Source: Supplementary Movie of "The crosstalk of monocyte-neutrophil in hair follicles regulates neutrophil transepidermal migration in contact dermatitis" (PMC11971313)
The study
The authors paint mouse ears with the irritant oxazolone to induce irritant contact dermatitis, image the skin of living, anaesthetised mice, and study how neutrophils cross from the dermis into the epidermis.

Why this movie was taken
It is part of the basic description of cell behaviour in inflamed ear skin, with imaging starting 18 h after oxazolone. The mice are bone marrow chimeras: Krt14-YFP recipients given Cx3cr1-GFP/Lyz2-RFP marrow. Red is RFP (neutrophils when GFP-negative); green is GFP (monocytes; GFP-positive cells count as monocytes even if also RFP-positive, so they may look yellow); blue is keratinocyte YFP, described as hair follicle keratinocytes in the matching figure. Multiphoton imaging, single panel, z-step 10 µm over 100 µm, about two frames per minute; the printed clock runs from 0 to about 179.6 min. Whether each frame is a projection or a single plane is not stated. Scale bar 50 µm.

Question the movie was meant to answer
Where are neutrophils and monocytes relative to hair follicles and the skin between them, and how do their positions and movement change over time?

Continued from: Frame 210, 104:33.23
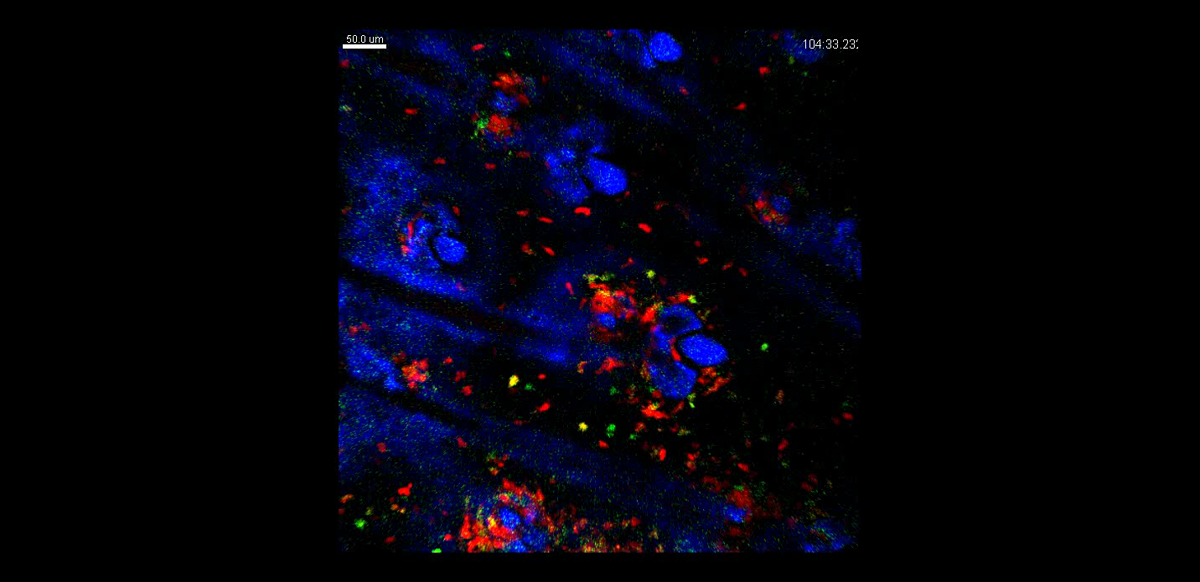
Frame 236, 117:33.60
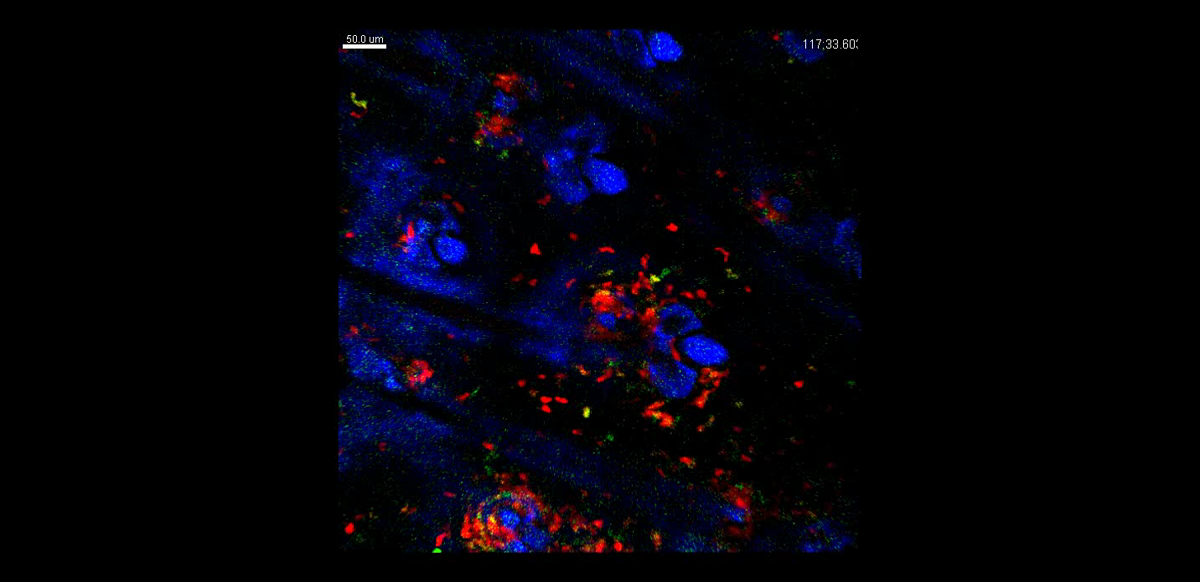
The neutrophils keep redistributing around the three-lobed follicle rather than accumulating steadily in the dermis below it. There, free cells spread in a loose chain at about 109-113 min and then thin only slightly, leaving three close together about 30 µm from the stationary double-positive monocyte by 117 min. Their number stays close to seven at a time, so it looks like continuous transit, perhaps along matrix or a vessel.

Above the upper lobe, separate neutrophils multiply after about 111 min, and by 117 min several crowd against the monocyte between that lobe and the central cluster. That monocyte hardly moves but changes outline, so neutrophils have probably come to it, through contact or a shared attractant. The follicle outlines change little, arguing against a large depth shift.

The lower-left cluster tightens at 109-111 min, then reopens into a ring, so the raggedness I noted earlier was reversible reshaping, not lasting dispersal. The central core and cleft body persist, with no visible epithelial crossing.

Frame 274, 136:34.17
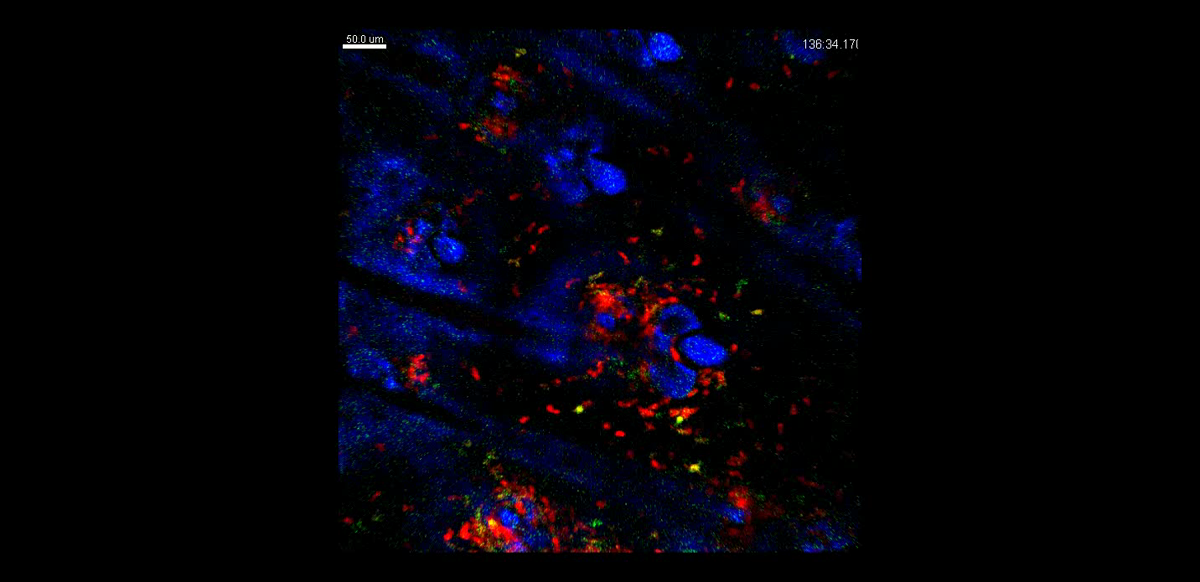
The bottom follicle becomes the main site of neutrophil gain. Free cells appear alongside from about 127 min, and RFP cover of its original outline rises from about 30% to 38%. The dense mass beside it enlarges, while arcs of RFP-positive cells remain in the gap between the round keratinocyte core and its outer wall, and one RFP-positive body sits there from about 124 min. This is where cells that had entered the follicle or its gland would lie, but without depth information it does not prove entry.

Below the three-lobed follicle, neutrophils keep streaming through the dermis. The three grouped cells have spread out by about 124 min and others pass, some touching the double-positive monocyte at about 127 and 136 min, while that monocyte shifts only some 10 µm in 19 minutes. Contact with it therefore seems brief, not retentive. Just outside the lower lobe, neutrophils loosen at 120 min and then repeatedly form short strands and clumps. A bright monocyte is clearly beside them by 133 min and stays to 136 min, again after neutrophils had gathered.

Neutrophils also thicken the band linking the central cluster to the upper lobe, as its bright monocyte fades, perhaps by moving or changing depth. The cleft body stays fixed.

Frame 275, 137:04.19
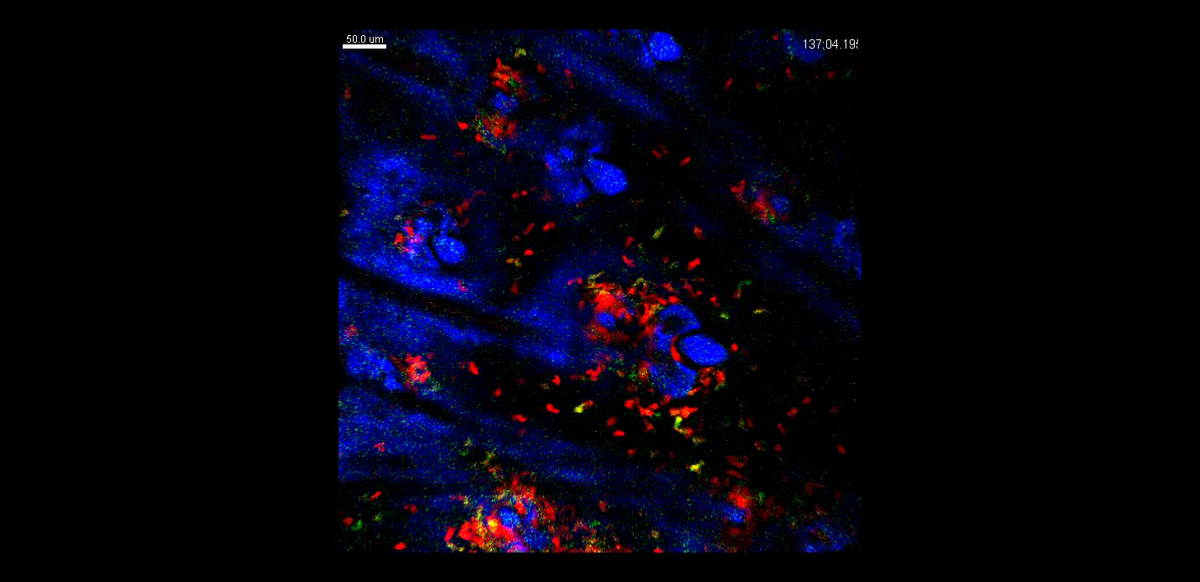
The system shows no clear new recruitment over these 30 seconds; free neutrophils crawl a little while follicle-associated groups mostly reshape in place. Between the follicles, several RFP-positive cells shift about 6-7 µm and lengthen or round up, as amoeboid crawling would produce, while close neighbours stay still. The lower-left cluster closes from a ragged C into a ring, repeating its earlier reversible reshaping. A neutrophil that seems new to its right was already faintly present. RFP, GFP and YFP signals all brighten together, so it and the dim body now beside the cluster have probably just become easier to see.

The cleft body keeps its place but now traces a longer arc between the lobes. It could be a sessile macrophage or trapped neutrophil stretching, or simply be better sampled.

The monocytes stay near their positions, but those beside the lower lobe and farther left become more elongated, probably by extending protrusions. The central and bottom hubs persist, with no visible epithelial crossing.

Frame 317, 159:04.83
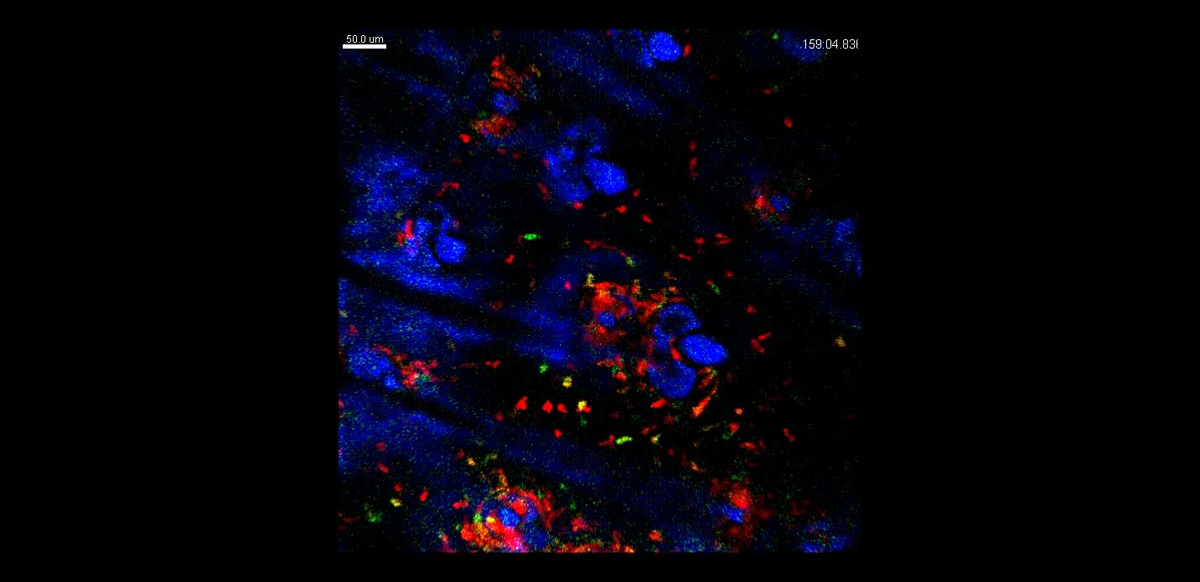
The follicle hubs gain neutrophils again while the dermal groups beside the three-lobed follicle thin. At the bottom follicle, RFP cover of the original outline rises from about 38% to 47%; cells persist between the round keratinocyte core and the outer wall, and those outside draw into a smooth curved band by 159 min, probably along the follicle sheath. At the small follicle in the lower right, a neutrophil patch above its core brightens and grows clearly by about 145-150 min. Free cells do not increase overall, so this is local accumulation, although entry remains unproven.

Below the three-lobed follicle, the branched groups hold until about 144 min, then disperse. Those at the outer side resolve into elongated bodies pointing into the dermis by 155-159 min, perhaps guided by matrix or a vessel. This repeats the earlier build-up and loosening, suggesting a transient local attractant.

Monocytes stay divided. One double-positive cell holds its place while neutrophils pass and line up beside it, whereas a bright GFP-positive cell below the follicle moves about 35 µm away over 11 minutes (roughly 3 µm/min). The central core persists, and the cleft body shortens again without leaving, so its longer arc was temporary.

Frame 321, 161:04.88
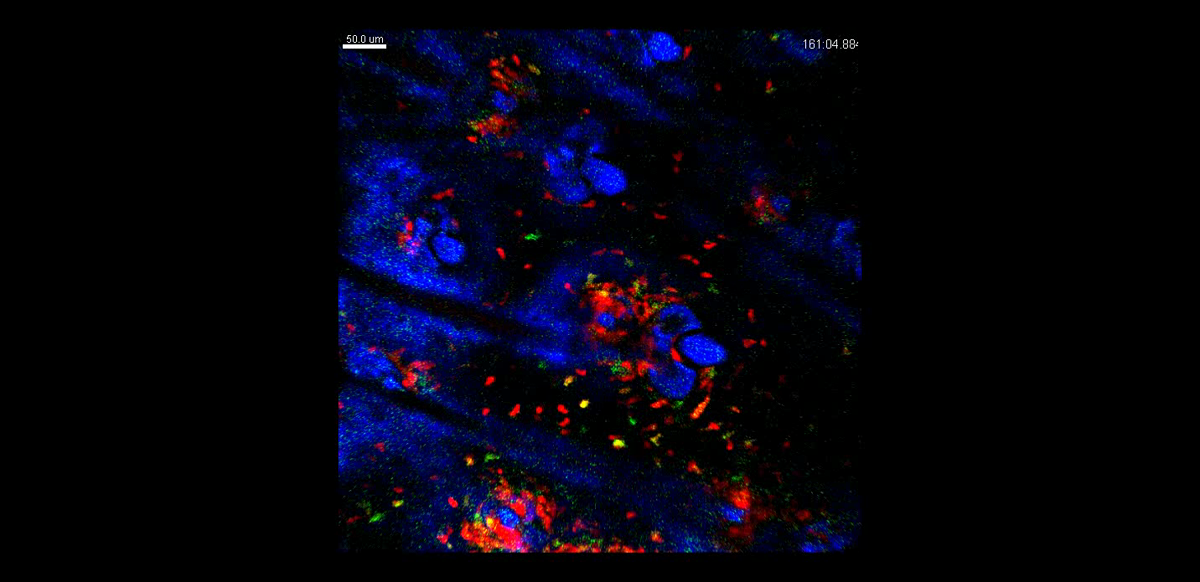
The neutrophils show how loosely the dermal groups are organised: a line that looks like a file is in fact cells moving independently. In the row between the lower-left cluster and the three-lobed follicle, the three leftmost cells drift away from the follicle by roughly 15, 7 and 9 µm, while the cell behind them holds position. By 160.5 min an extra body lies just below that cell, probably a neutrophil that slipped from beside the nearby double-positive monocyte. This again fits brief contact rather than capture.

Another neutrophil crawls about 20 µm downward (near 10 µm/min), passing to one side of the lower-left cluster without turning toward it, so any attraction there does not govern every nearby cell.

The double-positive monocyte and the GFP-positive cell near the left follicle barely move; one below the three-lobed follicle rounds up beside a neutrophil. Around the bottom follicle, the curved bands look more broken into separate bodies. The central core and cleft body persist, with no visible epithelial crossing.

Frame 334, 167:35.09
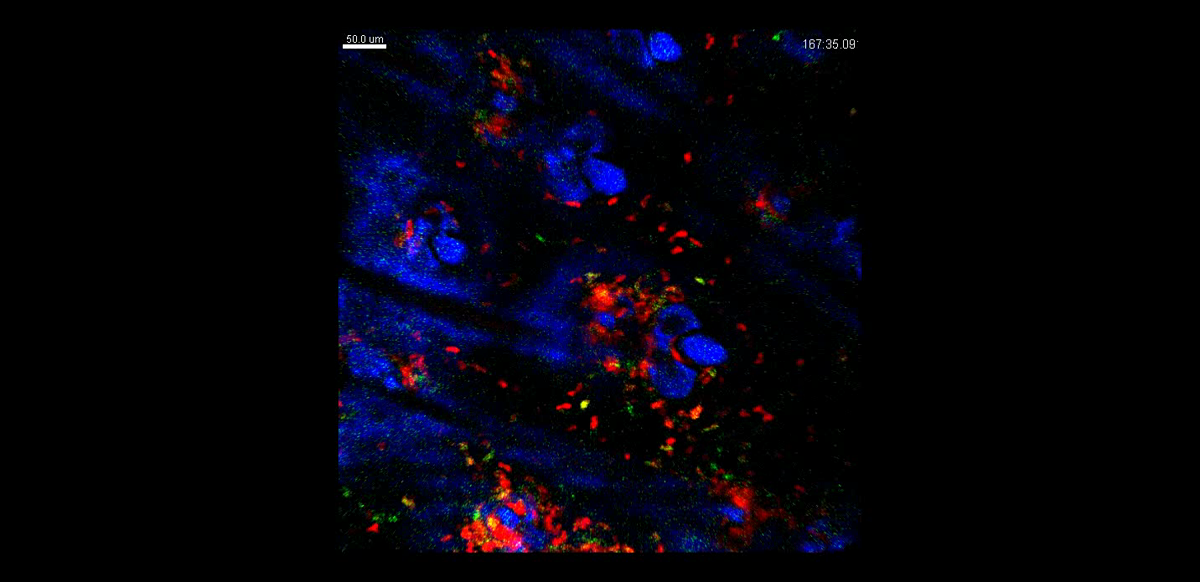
The dermal neutrophils keep regrouping while the follicle hubs persist. Between the upper and three-lobed follicles, scattered RFP-positive cells draw closer mainly after 165 min, leaving a loose group of four by 167 min. With no keratinocytes or clear GFP-positive monocyte at its centre, it could be a small attractant response or chance convergence along shared matrix.

The row left of the three-lobed follicle breaks up, supporting independent crawling. Neutrophils change position around its double-positive monocyte, which stays put. By contrast, the GFP-positive monocyte above the upper lobe crawls about 18 µm up and to the left (near 3 µm/min).

The band from the central cluster to the upper lobe thins, while the core persists. At the bottom follicle, neutrophils now extend above the mass and keep filling the space around the round keratinocyte core, which itself stays clear; about half of the follicle's original outline is RFP-positive. This could be entry or cells at another depth. The cleft body lengthens into an arc again without leaving, so this reshaping is repeated and still fits a sessile macrophage or a trapped neutrophil.

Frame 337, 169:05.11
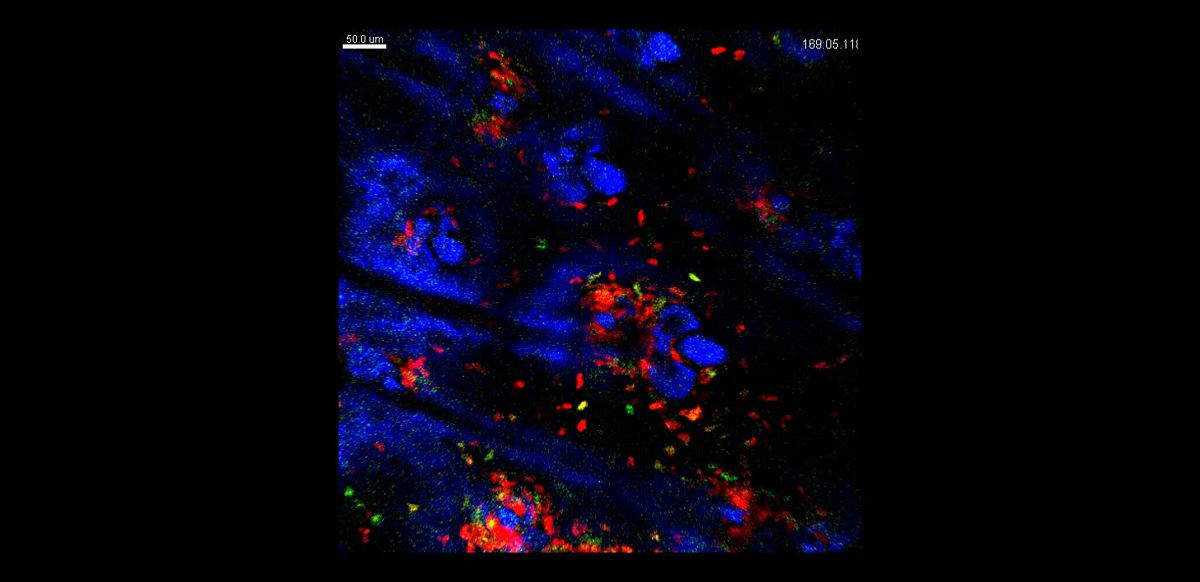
The loose neutrophil group between the upper and three-lobed follicles comes apart within these 90 seconds, its cells spreading downward and sideways. It had no stable centre, so chance convergence now looks likelier than a small attractant response.

Near the lower-left cluster, one neutrophil crawls about 15 µm toward the cluster's edge (near 10 µm/min, fastest in the first 30 seconds) while the cluster's ring closes into a compact, branched mass. This could be local attraction, but the neutrophil also dims, so it may be changing depth, and it has not joined. A neutrophil to its right that seems displaced may be another cell that was already faintly visible.

Two neutrophils shift roughly 12-14 µm around the double-positive monocyte, which barely moves, whereas the GFP-positive monocyte above the upper lobe continues another 7 µm or so up and left. The cleft body shortens once more in place. The central and bottom hubs persist, with no visible epithelial crossing.

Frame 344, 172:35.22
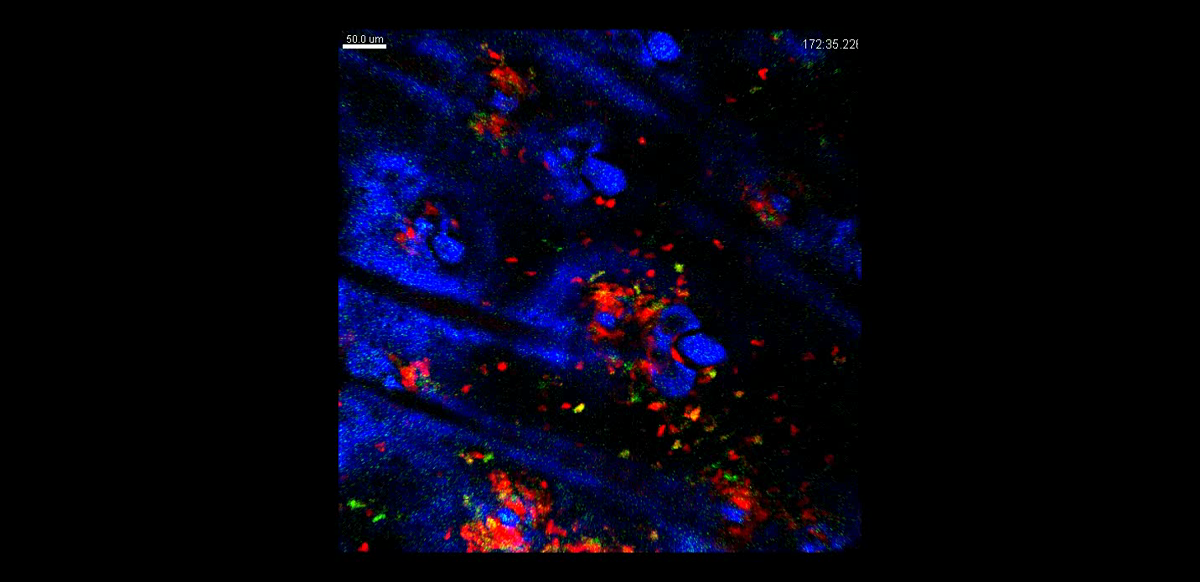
The neutrophils show that even the nearly bare upper follicle can guide or briefly hold passing cells. One slides roughly 20 µm along its lower border and meets a second by about 170 min; the pair is still side by side at 172 min, outside the keratinocytes. They may be sharing a path along the follicle sheath; two cells are too few to suggest a new swarm.

The GFP-positive monocyte above the upper lobe continues up and left, now about 20 µm in 3.5 minutes (near 6 µm/min), so it has sped up. In the far upper dermis, two neutrophils converge briefly, then one crawls on steadily at about 10-12 µm/min, still the faster cell type.

Above the bottom follicle, a neutrophil settles between GFP-positive cells by 171 min and stays, possibly through contact or a shared cue. The double-positive monocyte again holds still while neutrophils leave it. The lower-left cluster remains compact, the central core persists and the cleft body lengthens in place; no epithelial crossing is visible.

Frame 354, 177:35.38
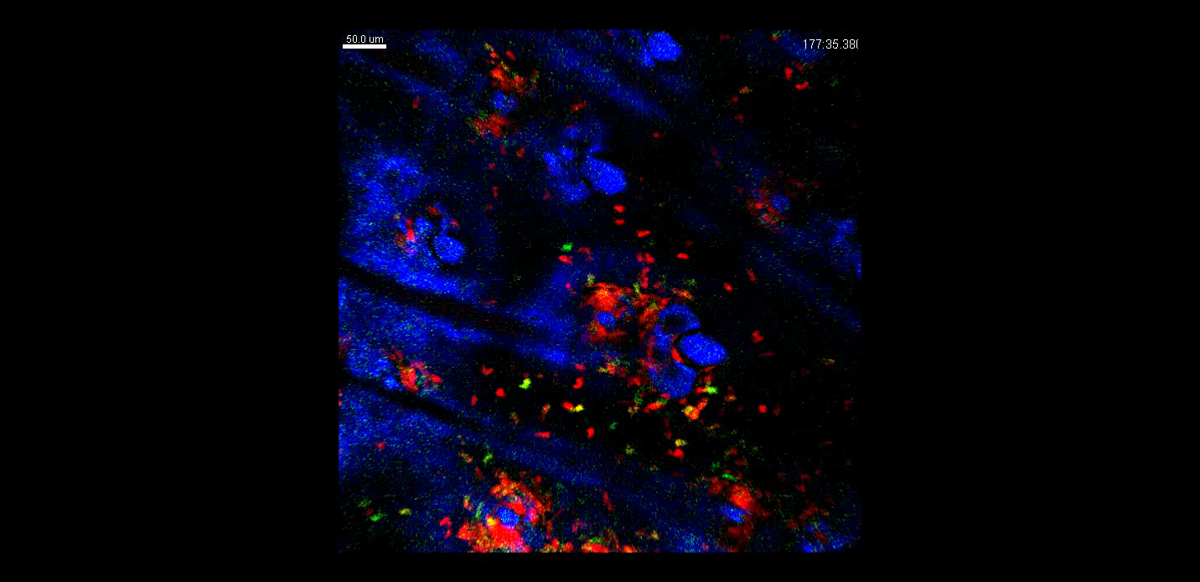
The upper follicle held its neutrophils only briefly: the pair I described along its lower border stretches against it until about 174 min, then both cells crawl off one after the other and lie below it in the dermis by 177 min. Contact alone therefore does not retain them. They now form a loose chain with others leading toward the band above the upper lobe, which gains a column of cells; this could be attraction to the hub or a shared path through matrix.

To the left of the three-lobed follicle, one neutrophil crawls roughly 50 µm down and away (near 10 µm/min). The monocytes remain slower. The one above the upper lobe reverses, moving about 20 µm back toward the lobe as it dims, and another slides about 18 µm along the lower lobe's outer border, which suits scanning. A bright GFP-positive cell appears abruptly farther left by 175 min, probably from another depth.

The central core, cleft body and double-positive monocyte stay put. No epithelial crossing is visible.

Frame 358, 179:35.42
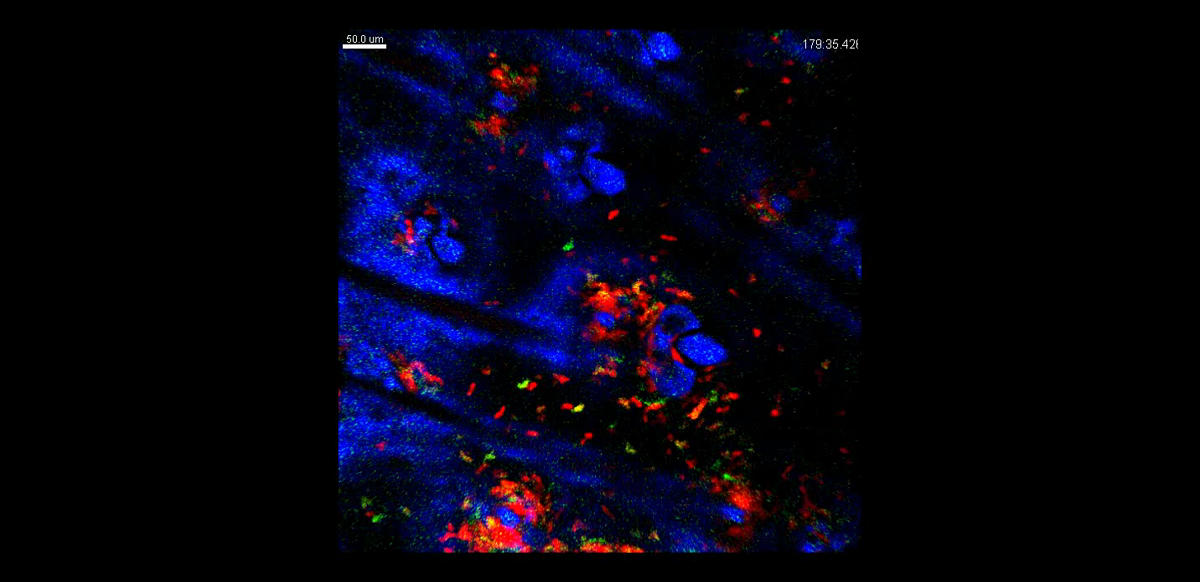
The neutrophils end the recording with fast dermal traffic around much enlarged follicle hubs. The loose chain I described as leading toward the band above the upper lobe instead breaks up. One cell crawls about 29 µm sideways past the hub (near 15 µm/min), a pair in the column separates, and others fade or reach the band's edge. Any pull from the hub is therefore selective or weak at this distance.

Left of the three-lobed follicle, one neutrophil travels steadily about 23 µm downward, while another moves roughly 20 µm toward the bright GFP-positive monocyte. By 179 min a different RFP-positive body abuts that monocyte, origin unclear. The double-positive monocyte and its adjacent neutrophil stay together, so some contacts last at least two minutes. GFP-positive signal lengthens along the lower lobe's border, suggesting a monocyte spreading there.

The central core and cleft body persist. At the bottom follicle, RFP now covers about half of the outline it had at the start, and its YFP-positive area has fallen by about a third while bare lobes and ovals change little, so neutrophils may be displacing or masking keratinocytes there. The upper follicle is still almost bare. Follicles therefore differ strongly in retaining neutrophils, but this movie does not establish epithelial entry.

